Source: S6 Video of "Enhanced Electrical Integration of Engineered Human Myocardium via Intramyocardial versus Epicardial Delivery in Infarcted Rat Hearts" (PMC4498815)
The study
The authors put cardiomyocytes derived from human embryonic stem cells (H7 or RUES2 line; which one is used here is not stated) into athymic rat hearts four days after ischemia/reperfusion injury. They compare three deliveries of 10 million cells: injected dispersed cells, injected micro-tissue particles (about 1000 cells each), and a scaffold-free tissue patch sutured onto the epicardium over the infarct.

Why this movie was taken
It is the example for the epicardial patch group; companion movies show the two injected groups. The heart was removed 4 weeks after implantation, perfused on a Langendorff apparatus at 37°C, and mechanically arrested with BDM. It was viewed through an epifluorescence stereomicroscope with a CCD camera while the host ECG was recorded separately. Only the human cells carry the calcium sensor GCaMP3 (brighter when calcium rises); host tissue does not express it. Single greyscale panel, 128 by 128 pixels, 1000 frames of which about 500 are distinct. No ECG trace, clock or scale bar is visible in the frames supplied; frame interval and scale are not given.

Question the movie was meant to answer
Does the graft's calcium signal change over time, where and with what rhythm, and how does that rhythm relate to the host heart's ECG?

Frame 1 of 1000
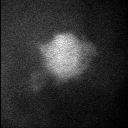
The human cardiomyocytes survive as one compact graft on the rat heart four weeks after the patch was sutured over the infarct, and they alone carry GCaMP3, so the glowing island is human muscle and the dim surround is host myocardium and scar, visible only through autofluorescence and scattered light. In a working cardiomyocyte, an action potential opens L-type calcium channels, the sarcoplasmic reticulum releases more calcium, and SERCA and Na/Ca exchange then clear it. GCaMP3 brightens with each such transient. Stem-cell-derived cardiomyocytes are immature and often fire spontaneously, so a graft can beat without the host. Gap junctions would let the graft fire as one unit, but following the host needs a conducting path across the epicardium and scar. BDM suppresses contraction, so brightness changes should mostly report calcium rather than motion.

Here the graft's core is bright throughout, with a dimmer flank on one side and a faint separate patch nearby, probably thinner or deeper graft, or autofluorescent tissue. One frame cannot say whether this is a calcium peak or the resting level, because GCaMP3 has baseline fluorescence and thicker tissue also looks brighter. Rhythm must come from later frames, and coupling from the ECG, which is not shown here.

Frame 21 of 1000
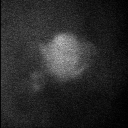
The graft is probably clearing calcium from its cytosol: GCaMP3 fluorescence falls gradually across the whole compact core, and more weakly in its dimmer flank, while the graft keeps its outline and position. The first frame therefore caught the graft above its resting level, probably near a peak or early in the decay of a transient. In cardiomyocytes this phase reflects SERCA returning calcium to the sarcoplasmic reticulum and Na/Ca exchange expelling the rest, though GCaMP3's own slow calcium release also stretches the visible decay (half-time about 130 ms at 37°C from its measured off-rate, PMC4630588).

All regions decline together, as cells sharing one transient would, with the flank slightly ahead: by frame 9 it has lost about a third of the signal it will lose, against a fifth or so in the core and the corner opposite. That small lead could mean earlier activation or faster clearance; an upstroke would show how activation spreads. The host surround and the faint neighbouring patch hardly change, which argues against dimming lamp light and makes that patch more likely autofluorescent or inactive. Photobleaching of GCaMP3 remains possible until the graft brightens again. One decline gives no rhythm.

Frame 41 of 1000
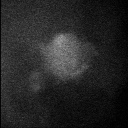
The graft is still in the falling phase of what is probably the same calcium transient. GCaMP3 fluorescence drops smoothly through the core and flank with no new rise, so the cells have not visibly fired again since the first frame. SERCA and Na/Ca exchange are presumably still lowering cytosolic calcium. Clearance is often slow in immature human cardiomyocytes, and the sensor's own lag makes it look slower still.

The fall now looks uneven. The middle of the core has lost more signal than a small area near one edge, which stands out more than before. That area may have a higher resting signal, from thicker tissue or more sensor, or its cells may clear calcium more slowly; a full cycle would separate these.

The neighbouring patch and host surround stay nearly constant, so the patch still shows no activity of its own. Bleaching is not excluded until the graft brightens again, and there is still no interval between beats to compare with the host.

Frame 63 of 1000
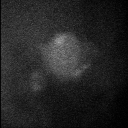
The graft is approaching its diastolic calcium level without having fired again. GCaMP3 fluorescence falls a little further through the core and flank, and most of that loss comes early in the interval, with little change toward the end. A fall that slows like this fits calcium clearance: as cytosolic calcium drops, SERCA and Na/Ca exchange have less to move, so removal tapers off. Bleaching can also slow with time, so only a new rise will settle the cause.

As the core dims, the area near one edge and a narrow strip along the opposite margin stand out by contrast, but neither brightens. They are therefore not visible sites of new activation. A steady background from denser graft, more sensor or autofluorescence now seems likelier than slower clearance, though the resting level must be reached to tell.

The neighbouring patch stays steady. The graft is in a long quiet interval between beats, whose length, and relation to the host's rhythm, remain unknown.

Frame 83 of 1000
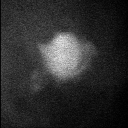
The graft fires again, and excitation sweeps quickly through all its human cardiomyocytes. After a brief low plateau, GCaMP3 fluorescence rises through the core and both side flanks, slightly at first, then steeply to its maximum in about twelve frames, whereas the previous fall took about sixty. Fast release and slow clearance are what L-type entry triggering sarcoplasmic reticulum release, followed by pumping, should produce. The recovery rules out bleaching as the main cause of the earlier dimming.

The rise starts in the dimmer flank, at frame 67, and crosses the core toward the pointed corner opposite. At frame 71 the flank is nearly two thirds of the way up, the core about 40% and the corner under 30%; by frame 83 the flank has begun to fade while core and corner stay near their brightest. Activation therefore appears to enter from the flank and reach the far corner about three frames later. Rapid recruitment of the whole graft suggests electrical coupling among its cells.

The bright area and marginal strip blend into the active core, supporting a higher resting signal there. The neighbouring patch does not join the transient. Whether a graft pacemaker or the host triggered this beat cannot be told without the ECG.

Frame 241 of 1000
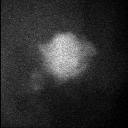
The graft keeps beating as one unit, and its rhythm looks regular. The human cardiomyocytes are near peak GCaMP3 fluorescence around frames 79, 161 and 241, a beat about every 82 frames; the bright first frame fits a similar spacing. Each decay is largely complete after about 45 frames, and no extra beat falls between.

In the latest cycle, calcium clears gradually, stays low for about 20 frames, then rises across core and flanks in about twelve. Peak and resting levels match the earlier beat, so calcium handling appears stable, with no sign of alternating strong and weak beats.

The area near one edge and the marginal strip stand out again at rest, confirming a persistent background difference rather than activation sites. The dimmer flank is brighter now than at frame 83 because this frame lies earlier in the beat. In both upstrokes of this interval the flank reaches half its rise about three frames before the pointed corner opposite, repeating the earlier order and favouring a fixed entry side.

The neighbouring patch still stays silent. Regularity suits either a graft pacemaker or host pacing; only the ECG can decide.

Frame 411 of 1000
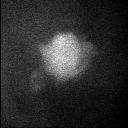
The graft keeps the same regular beat, with no sign of failing or drifting. Upstrokes at about frames 317 and 399 continue the 82-frame spacing, with crests near 325 and 409. Each transient again clears most of its calcium in about 45 frames and pauses near rest. Matching peaks and resting levels suggest that calcium release and SERCA and Na/Ca exchange removal balance from beat to beat.

The latest upstroke again sweeps across the graft. At frame 401 the dimmer flank has made over four fifths of its rise, while the core and the pointed corner opposite have made about three fifths; during decay the flank fades first. The calcium signal stays above half its height for nearly the same time in flank and corner, so faster clearance in thinner tissue explains this poorly. Earlier activation of the flank is the better reading.

The neighbouring patch again shows no transient. Such steadiness fits a graft pacemaker or a fixed relation to host beats, and the ECG must distinguish them.

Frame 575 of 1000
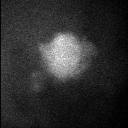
The graft goes on firing as one steady unit, its beats about 82 frames apart. Upstrokes at about frames 482 and 564 continue the same series, and six such intervals reach back to the first upstroke, near frame 71. Peak and resting levels look unchanged, so calcium release and clearance stay balanced, with no obvious bleaching.

The last cycle strengthens the case for ordered activation. At frame 565 the dimmer flank has made about four fifths of its rise, while the core and the pointed corner on the opposite side are only a little over halfway. At frame 575 the corner is at its brightest and the flank has begun to fade. Because both are thin margins, thickness alone explains the difference poorly, and because the signal lasts about as long in each, different calcium kinetics explain it poorly too. A wave probably crosses from flank to corner.

The neighbouring patch remains silent. An entry side could be a graft pacemaker or a host connection, which only the ECG could help separate.

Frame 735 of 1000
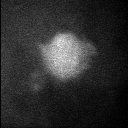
The graft has completed about two more beats with its rhythm and calcium handling unchanged. Upstrokes at about frames 646 and 729 bring GCaMP3 to its crest near 655 and 737, still about 82 to 83 frames apart. In each cycle calcium is mostly cleared in about 45 frames, stays low for about 20, then surges across the graft in about twelve, with no extra beat between.

Frames 575 and 735 catch slightly different phases of the beat, which helps the case for a wave. At 735 the dimmer flank is at its crest while the pointed corner opposite is still about a tenth short of its own; at 575 the flank had begun to fade and the corner was at its brightest. In both upstrokes of this interval the flank leads the corner by about three frames. This repeated order suggests excitation reaches the flank first and the corner last.

The resting bright area and strip return unchanged, and the neighbouring patch stays silent. Steady conduction shows cells coupled within the graft; coupling to the host remains untested without the ECG.

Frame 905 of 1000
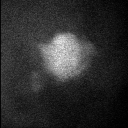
The graft has fired about two more times with its rhythm, calcium release and clearance unchanged. Upstrokes at about frames 812 and 894 extend the 82-frame series, and ten such intervals span frames 71 to 894. Similar peaks and resting levels argue against rundown, appreciable bleaching or alternating beats.

The latest upstroke repeats the spatial order. At frame 895 the dimmer flank has made nearly four fifths of its rise, the core about three fifths and the pointed corner under half; ten frames later core and corner have filled in while the flank has begun to fade. The flank leads the corner by about three frames, roughly 4% of the cycle, though glow scattered from the bright core may shorten the apparent lag. In other human grafts conduction is under a quarter as fast as in neighbouring host muscle, with little connexin-43 (PMC7523067); without a scale and frame interval, this lag cannot be turned into a speed.

The neighbouring patch stays silent. Repeatable entry from the flank fits either a graft pacemaker or a host connection; without the ECG, this movie cannot decide.

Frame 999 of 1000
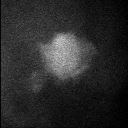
The graft completes one more calcium cycle and is already clearing the next transient as the movie ends. GCaMP3 falls from frame 905, fastest at first, and is low by 952 and 968. The next upstroke, at about frame 976, again begins in the flank: at 975 the flank is over halfway up, the core under a third and the pointed corner about 15%. By 983 all three are bright again, and by 999 they are dimming. The spacing of about 82 frames holds, and the wave direction is the same as before.

Over roughly twelve cycles the human cardiomyocytes show no missed beat, alternation or rundown, so they remain excitable and well coupled to one another. The neighbouring patch never joins. In rabbits, epicardial patches of human cardiomyocytes beat more slowly than the host, with no conclusive coupling, possibly because a fibrous layer lies between them (PMC8410032), so an internal pacemaker is plausible here. Yet regularity alone cannot exclude host capture; that needs the simultaneous ECG.

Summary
The human cardiomyocytes form one compact, electrically coupled graft on the rat heart. Each excitation probably lets calcium in through L-type channels and triggers release from the sarcoplasmic reticulum; SERCA and Na/Ca exchange then clear it. GCaMP3 reports only the calcium cycle, not these individual steps.

The movie opens at the crest of a beat, and the graft is near rest by frame 63. Twelve upstrokes follow, half-risen at about frames 71, 153, 235, 317, 399, 482, 564, 646, 729, 812, 894 and 976. They are 82.3 frames apart on average and the interval ranges only from 81 to 83. Calcium rises in about twelve frames, is nine-tenths cleared about 45 frames after the crest, and stays low for roughly 20. Peaks and resting levels change by only a percent or two of the signal, with no missed, extra or alternating beats.

In every beat the dim flank brightens first, then the core, and the opposite corner last, about three frames later. The graft probably conducts a wave in that direction. At frame 999 it is clearing its final transient.

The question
The movie answers this partly. It clearly shows that the graft's calcium changes over time: GCaMP3 is low at frame 63 and high at 241 and 735, and twelve whole-graft transients follow one another. Activity is confined to the core, flank and corner; the host lacks the sensor, so its activity is invisible here. The rhythm is regular at about 82 frames per beat, but without a frame interval it cannot be given as a rate.

The movie does not answer how this rhythm relates to the host's. A steady beat could come from a pacemaker within the graft or from host capture at a fixed ratio. The two companion grafts, described as following their hosts 1:1, beat about every 43 and 27 file frames. If all three files share a frame interval, which is not stated, this graft beats at about a half to a third of those rates, which would suit a slow pacemaker of its own. Different hearts, frame intervals or a fixed capture ratio could also explain it. Only the simultaneous ECG can separate these.

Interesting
1. The flank leads and the corner lags: at 895 the flank has made nearly four fifths of its rise and the corner under half; at 575 the corner is at its brightest as the flank fades. The order repeats in all twelve upstrokes, and the signal lasts about as long in flank as in corner, so I am confident in the order and that it is a time shift rather than different calcium clearance. Its cause, a fixed pacemaker or a host entry site, is open. Fast voltage mapping, with pacing from the corner, could test it.

2. An area near one edge and a marginal strip remain bright at rest (frame 63), but neither adds a larger transient than the tissue around it. Their extra light is therefore steady, which argues against simply more beating cells or more sensor. Autofluorescence, suture reaction, or quiescent or calcium-loaded graft cells are likelier. Ratiometric calcium imaging and histology for GCaMP3 and human markers would help.

3. The neighbouring patch brightens slightly with each beat, but only as much as the glow that spreads smoothly from the graft; it looks clearer at 63 than at 241 because that glow is then lowest. It has no transient of its own that can be detected here, and may be scar, suture reaction or quiescent graft. Stimulate it directly, then section it.

